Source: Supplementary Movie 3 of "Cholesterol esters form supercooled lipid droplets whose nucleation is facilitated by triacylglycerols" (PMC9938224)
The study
Cells store cholesteryl esters (CE) and triacylglycerols (TG) in lipid droplets. TG (triolein) melts at about 4 °C, but CE (cholesteryl oleate) melts at about 44 °C. The authors use artificial emulsions, model membranes, simulations and cultured cells to ask what physical state CE takes in droplets and how CE droplets form.

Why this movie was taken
It belongs to the test-tube part; no cells are filmed. CE was melted at 50 °C, mixed into hot aqueous buffer by vortexing and sonicating, then cooled below its melting point. The emulsion was placed in a spectrophotometer cuvette, where droplets rise and flatten at the water-air interface. It was filmed in brightfield with a fast camera; there is no fluorescent marker, and grey levels reflect only how light passes through the sample. Single panel. No clock or scale bar is visible in the first and last frames; the temperature during filming, frame interval and playback speed are not stated, and many frames are duplicates.

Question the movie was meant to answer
What, if anything, happens to a CE droplet at the water-air interface when it meets a solid particle?

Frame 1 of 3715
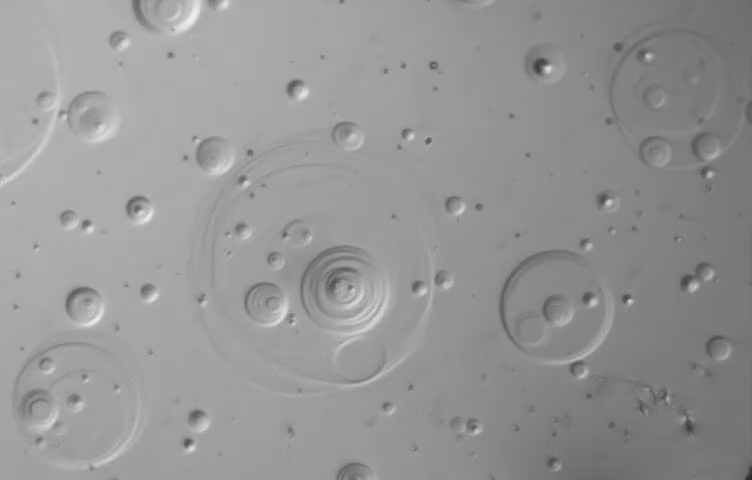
The system is a protein- and cell-free stand-in for the neutral-lipid core of a lipid droplet: cholesteryl ester (CE) dispersed in buffer, with no living machinery to control its physical state. CE melts at about 44 °C, above body temperature, yet a liquid can persist below its melting point (supercooling) if no crystal nucleus forms. Each isolated droplet must nucleate on its own, so small volumes can stay fluid for a long time. A foreign solid surface can lower that barrier, and the experiment asks whether contact with one changes a droplet's state.

At the start, the CE appears fluid. Droplets of many sizes have smooth, circular outlines set by interfacial tension, and the larger ones have spread into broad, faint lenses at the water-air interface, with no facets or needles. Concentric rings in several droplets suggest stepped thickness, possibly from stacked smectic (liquid-crystalline) layers, although optical interference could contribute. Ordered but fluid CE therefore cannot be excluded without polarised light. Smaller round bodies overlap the large lenses; whether they sit within, on or beneath them is unclear. Irregular, angular debris, probably the solid particle, lies near the large lens on the right. It trails a thin strand that ends just short of a small round droplet beside the lens rim. Its composition is unknown and it has not visibly altered any droplet.

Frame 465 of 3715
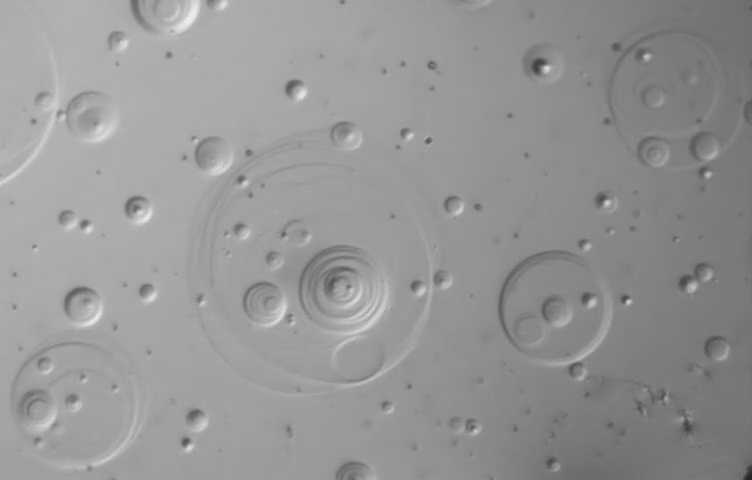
The CE stays in its starting state: no droplet has crystallised, spread, retracted or fused, and the whole population shifts together by only a trace, which is drift of the surface or stage rather than droplet movement. Outlines remain smooth and round, so if the sample is below its melting point, as the preparation implies, the CE is still held in a metastable fluid or liquid-crystalline state, presumably because nothing has nucleated a crystal.

The concentric rings in the central droplet and its neighbour keep their spacing, and touching or overlapping bodies stay separate. That fits viscous, layered CE, but a static lens producing interference fringes would look the same, and the duplicated frames leave the real waiting time unknown. The debris itself has not visibly grown, but the small droplet beside the right-hand lens and the tip of the debris strand draw slightly closer, until they almost touch. The droplet is still round, so the effect of solid contact remains untested here.

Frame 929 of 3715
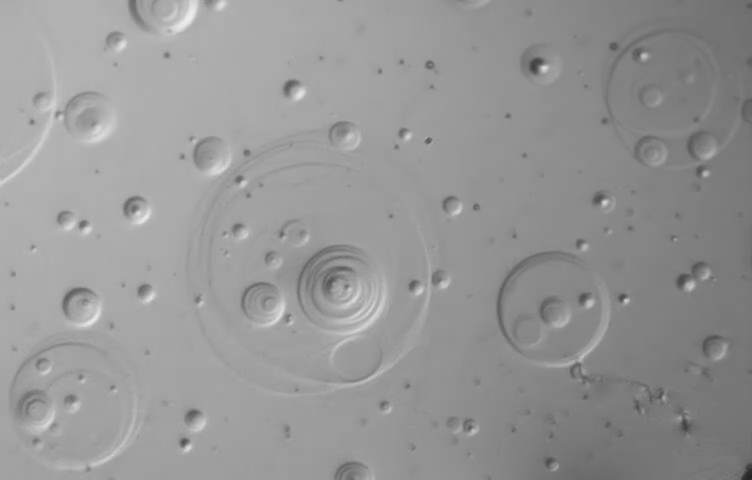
The first CE droplet appears to be solidifying, and it is the small one between the right-hand lens and the debris. Soon after the interval begins, by about frame 530, the tip of the debris strand meets its side and a dark nub forms there. The touched side then flattens and the droplet gradually loses its round outline. By the end it is a smaller, irregular body with a bright, pointed contact on the lens rim. Fluid CE should relax to a curved shape under interfacial tension, so a lasting angular form suggests that contact seeded a solid. Partial draining, or wetting along the strand, could also deform it.

The lens is now linked to the debris through this droplet, but its rim stays smooth away from the contact and its inclusions keep their places, so no transition has visibly spread through it. Whether the strand is CE crystal or foreign material is unclear.

A second, untouched-looking droplet, the one above the debris, also stops being perfectly round: a small fixed corner appears on its far side at about frames 590 to 650. That may be the start of a separate solidification, though no contacting particle is clearly seen. Other separate droplets remain round, consistent with nucleation being needed droplet by droplet.

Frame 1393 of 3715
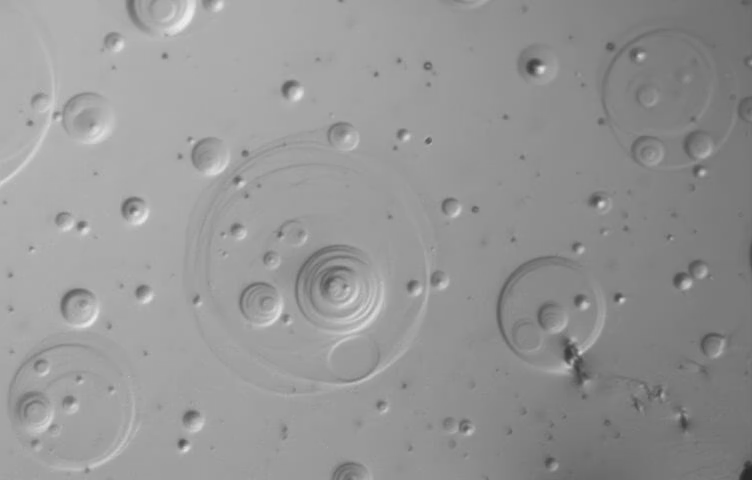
Solidification has now passed from the small seeded droplet into the large lens. A rough, dark, branched mass starts as a bright point at the contact, pierces the rim and advances gradually inward to about a quarter of the lens's width, while the link outside also thickens. Growth from one site into CE that stayed smooth for so long fits a supercooled or liquid-crystalline phase recruited onto a crystal seed, with no fresh nucleation needed. This strengthens the seeding reading over simple draining, although brightfield cannot prove crystallinity.

The rest of the lens still behaves as a fluid. Its far rim stays curved but draws slightly toward the contact, so the lens is about 4% narrower than at the start of the interval, and its inclusions shift the same way beyond the general drift, without losing their round shape. CE is probably flowing to the growing solid, though capillary pull could contribute. Apart from the droplet above the debris, which keeps its small corner, unconnected droplets remain round, so the surrounding water does not visibly transmit the transition.

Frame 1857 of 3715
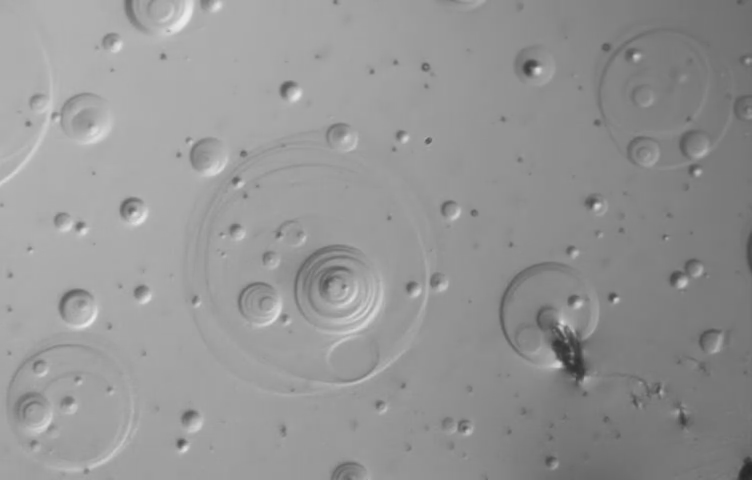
The CE solid keeps growing at the expense of the large lens. The dark mass lengthens and widens steadily into a fan of coarse, elongated fingers, while its outer end stays anchored at the strand. Its tip now reaches the central round inclusion and partly obscures it. New material is therefore added mainly at the inner front and sides, as expected if CE molecules join an existing crystal. Gradual growth rather than a sudden flash probably reflects slow ordering of bulky molecules in viscous CE.

The lens's far rim has drawn inward and its diameter has fallen by about 9% in this interval, to about 14% below its starting value, yet the rim stays smooth and curved. Fluid CE therefore still feeds the solid and relaxes around it, rather than the whole lens freezing at once. Small separate droplets near the lens are drawn slightly toward it, while those farther away are not, so the contracting lens probably drags the surrounding interface with it. They remain round. Whether the inclusion itself is converting is unclear.

The droplet above the debris does change: its corner sharpens and the side next to it straightens, as a solid facet might, though the cause is unknown.

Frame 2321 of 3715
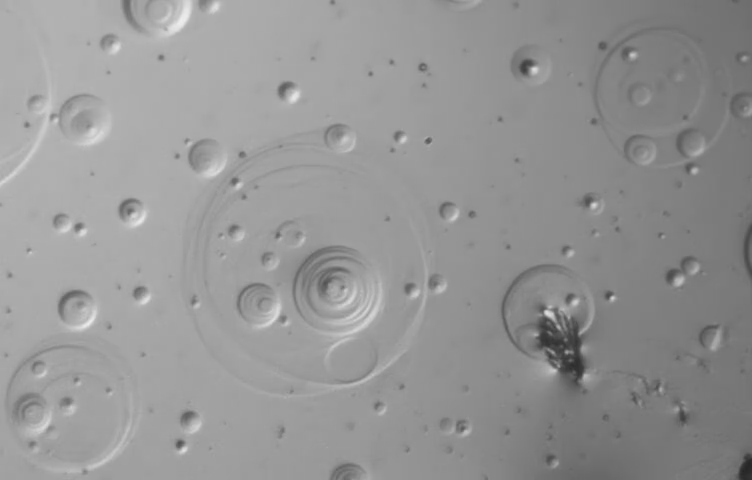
The CE crystal front has overrun the central round inclusion, answering part of the question left open last time. The inclusion's outline is progressively covered from the contact side, shrinks to a dark crescent by mid-interval and is gone by about three-quarters of the way through, with coarse fingers now filling its place. It was not pushed ahead of the front, so it was probably CE that joined the solid, although an opaque crystal lying over it would look similar. The fan also broadens sideways and begins to cover the pale inclusion beside it, while the small bright inclusion near its tip stays round.

Growth remains steady, and the lens loses a further 7 to 8% of its diameter, mostly from the side away from the contact, with a smooth rim. Fluid CE therefore still flows toward the solid, which now takes up a sizeable share of the lens. Late in the interval the film ahead of the front turns faintly mottled, while the film of the unconverted central lens does not. Uneven thinning or fine crystallites could cause this.

The cornered droplet above the debris now shows a sharper, straight internal edge, possibly a facet from separate solidification, though a fold or fused boundary could look alike. Other isolated droplets stay round.

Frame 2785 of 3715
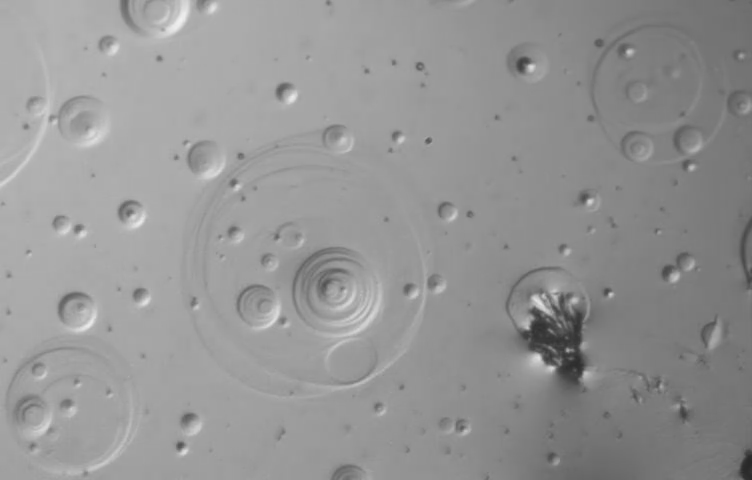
The CE solid now spreads mainly sideways. It covers the pale inclusion progressively from the contact side, hiding it by about mid-interval, and then reaches the lens rim beyond it. There the rim loses its smooth curve and becomes jagged, so solid CE probably now sets the outline where fluid under interfacial tension did before. The small round inclusion near the tip is partly covered by the end. The lens has narrowed by nearly another tenth while its free rim remains mostly curved, showing that a shrinking fluid reservoir still supplies the solid.

The cornered droplet above the debris has changed from a rounded body with an internal edge into a narrower, spindle-like one with projecting points. This strengthens the case for a second solidification and makes a simple fold or fused boundary less likely. A faint strand lies nearby, so seeding by contact is possible, but I cannot see a clear connection.

Late in the interval, from about frame 2700, a large smooth droplet at the field's right edge gains a dark point with a small bright spot on its rim, much like the contact at which the first lens began to convert. It may be a third start. Most droplets away from the debris stay round and apparently fluid.

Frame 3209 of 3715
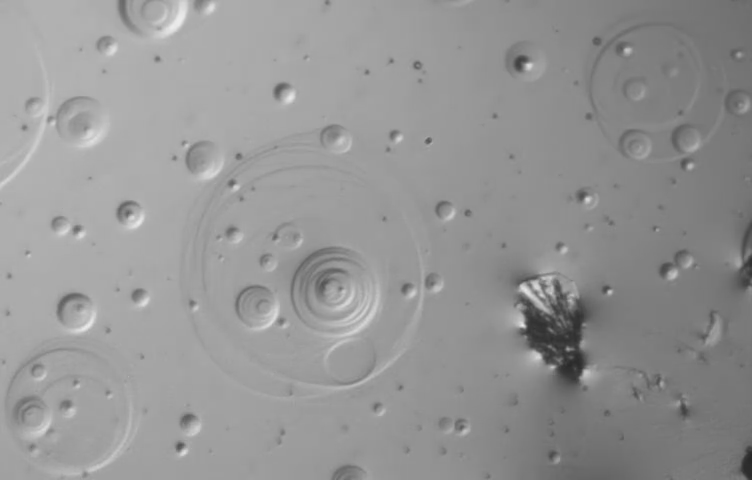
The CE solid has now taken over nearly the whole lens. The fingers lengthen toward the free rim while that rim steadily retracts to meet them, and in the last third of the interval the curved outline gives way to a straighter, angular one. The rim is probably now a thin remnant of fluid CE stretched and pinned between the fingertips, since a pale film still shows between the outer fingers. The body covers much less area than the starting lens, more than the slight density rise on freezing should cause, so CE has probably piled up from a thin film into a thicker crystal mass.

The cornered droplet narrows further into a curved sliver, again unlike a relaxed fluid. At the field's right edge, the dark point on the large droplet spreads early in the interval, from about frames 2820 to 2860, into a dark, rough patch with bright spots that keeps enlarging. This is probably a third solidification. It begins from one place on the rim, but what touches the droplet there cannot be made out at the field's edge. Small droplets close to the fan but not touching it stay round. That is consistent with contact being what converts them, though they could simply not have nucleated yet.

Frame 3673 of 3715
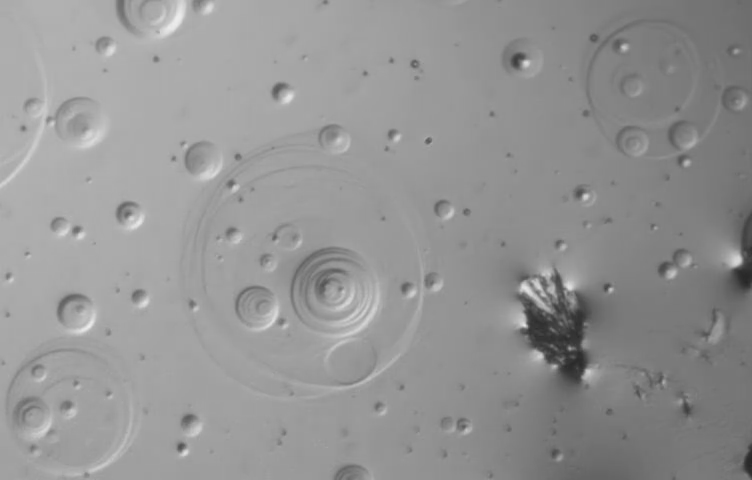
The CE crystal finishes converting its lens and then stops. A last pale film, held between the outer fingertips at the start, retracts within the first third of the interval and leaves a ragged edge with bare, projecting fingers. After that the body barely changes, apart from a spike that sharpens slightly at its free end. It covers roughly 60% of the area of the starting lens. Growth thus ends when the connected fluid runs out, as expected for CE, which is almost insoluble in water and cannot readily feed the crystal from other droplets.

At the field's right edge, the dark, rough patch enlarges throughout the interval and its bright point strengthens, supporting continued solidification there: that droplet converts on its own schedule while the first has finished. The curved sliver holds its non-round shape. Separate droplets, including small ones near the fan, stay round and apparently fluid. Together this fits metastable CE that solidifies after contact with a seed, though the strand's identity remains unknown and brightfield alone cannot prove crystalline order.

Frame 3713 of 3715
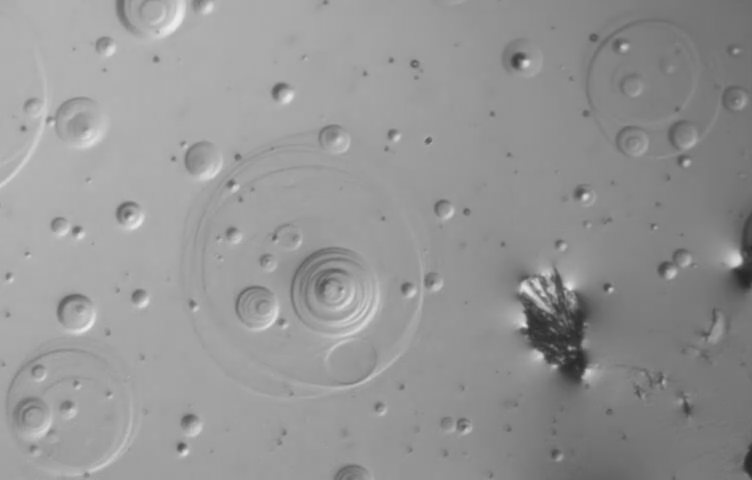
The CE does not visibly change over this short closing stretch. The fan-shaped solid keeps its ragged edge and projecting fingers, the curved sliver stays angular, and the patch at the right edge holds its size. With the fluid of its own lens used up, the crystal has no connected supply left. It does not relax back to a round shape as a liquid would, although so brief an interval, with duplicated frames, is a weak test of permanence.

The large central lens and the other separate droplets remain smooth and round, with their rings and inclusions in place. Fluid-like and solid-like CE therefore coexist in the same bath, probably because the round droplets are metastable and unseeded rather than warmer. The movie shows solidification following contact in one linked chain; the triggers of the other two apparent solidifications were not clearly seen. An opaque, rough mass at the corner of the field beyond the debris, in view since the beginning, looks as dark as the finished fan. Solid CE may therefore have been present in the sample from the outset, and the debris could be a fragment of it, but that is a guess.

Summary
Cholesteryl ester (CE) droplets can stay fluid, or fluid but ordered, below their melting point because each isolated droplet must form its own crystal nucleus. Temperature was not shown, so supercooling is inferred from the preparation. All clearly seen droplets start smooth and round, including a small one between a large lens and the tip of a debris strand. By about frame 530 the strand meets this small droplet, which by 929 is angular and touches the lens. By frame 1393 a rough, branched solid has entered the lens from that contact. It grows inward steadily, covering the central inclusion by about 2200, while the smooth rim shrinks from its starting diameter by about 14% by 1857 and 27% by 2785, showing fluid CE still feeding it. By 3209 nearly the whole lens is converted; the last pale film retracts by about 3360, and growth stops. A droplet above the debris gains a corner by about 650 and slowly becomes a sliver, complete by 3209. Another at the right edge shows a rim point from about 2700 and then roughens to the end. Most separate droplets, including the large central lens, stay fluid-looking. Real durations are unknown.

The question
Contact with the solid is followed by apparent crystallisation: the small droplet loses its round shape, then the solid passes into the adjoining lens and consumes it. Frames 465–929 show contact and the first change, 1393–3209 growth from that single site, and 3673–3713 a persistent angular solid. The unchanged central lens serves as an internal comparison. The movie answers the question partly: the change and its origin at the contact are clear, but seeding as the cause rests on essentially one linked chain. The particle's identity is unknown, brightfield cannot prove crystalline order, and two other apparent solidifications have no clearly seen trigger. One of them starts within about a hundred frames of the first contact.

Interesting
First, solidification passes from a small droplet to a larger neighbour through a narrow contact. In cells, touching droplets might likewise convert one another, although surface phospholipids and proteins could block this. I am fairly sure of the relay here, but its relevance to cells is a guess. Micromanipulated droplet pairs, with and without a phospholipid coat, would test it.

Second, concentric rings persist in several unconverted droplets. In the same paper's CE spreading movie, which appears to end in this same field, a ringed droplet drifts against a large lens and comes to overlap it with its rings intact; the TG movie shows no such rings. The rings therefore seem to belong to the CE droplets themselves. They could be thickness steps left by unstable spreading, or steps between stacks of smectic layers, as CE-rich droplets are known to form in cells and simulations (PMC9607156). I cannot tell which, and optical interference may still set their contrast. Polarised light and X-ray scattering during cooling would distinguish them.

Third, the lens ends as a solid covering only about 60% of its starting area, far less than the density rise on freezing should leave, while its rim retracts smoothly and nearby droplets are drawn toward it as it contracts. Fluid CE probably flows into a thicker crystal, whose fingers could deform or pierce a membrane. I am confident of the contraction, but only moderately of the flow and least of membrane damage. Tracer beads, height profiling and crystals grown beside model membranes would test these steps.

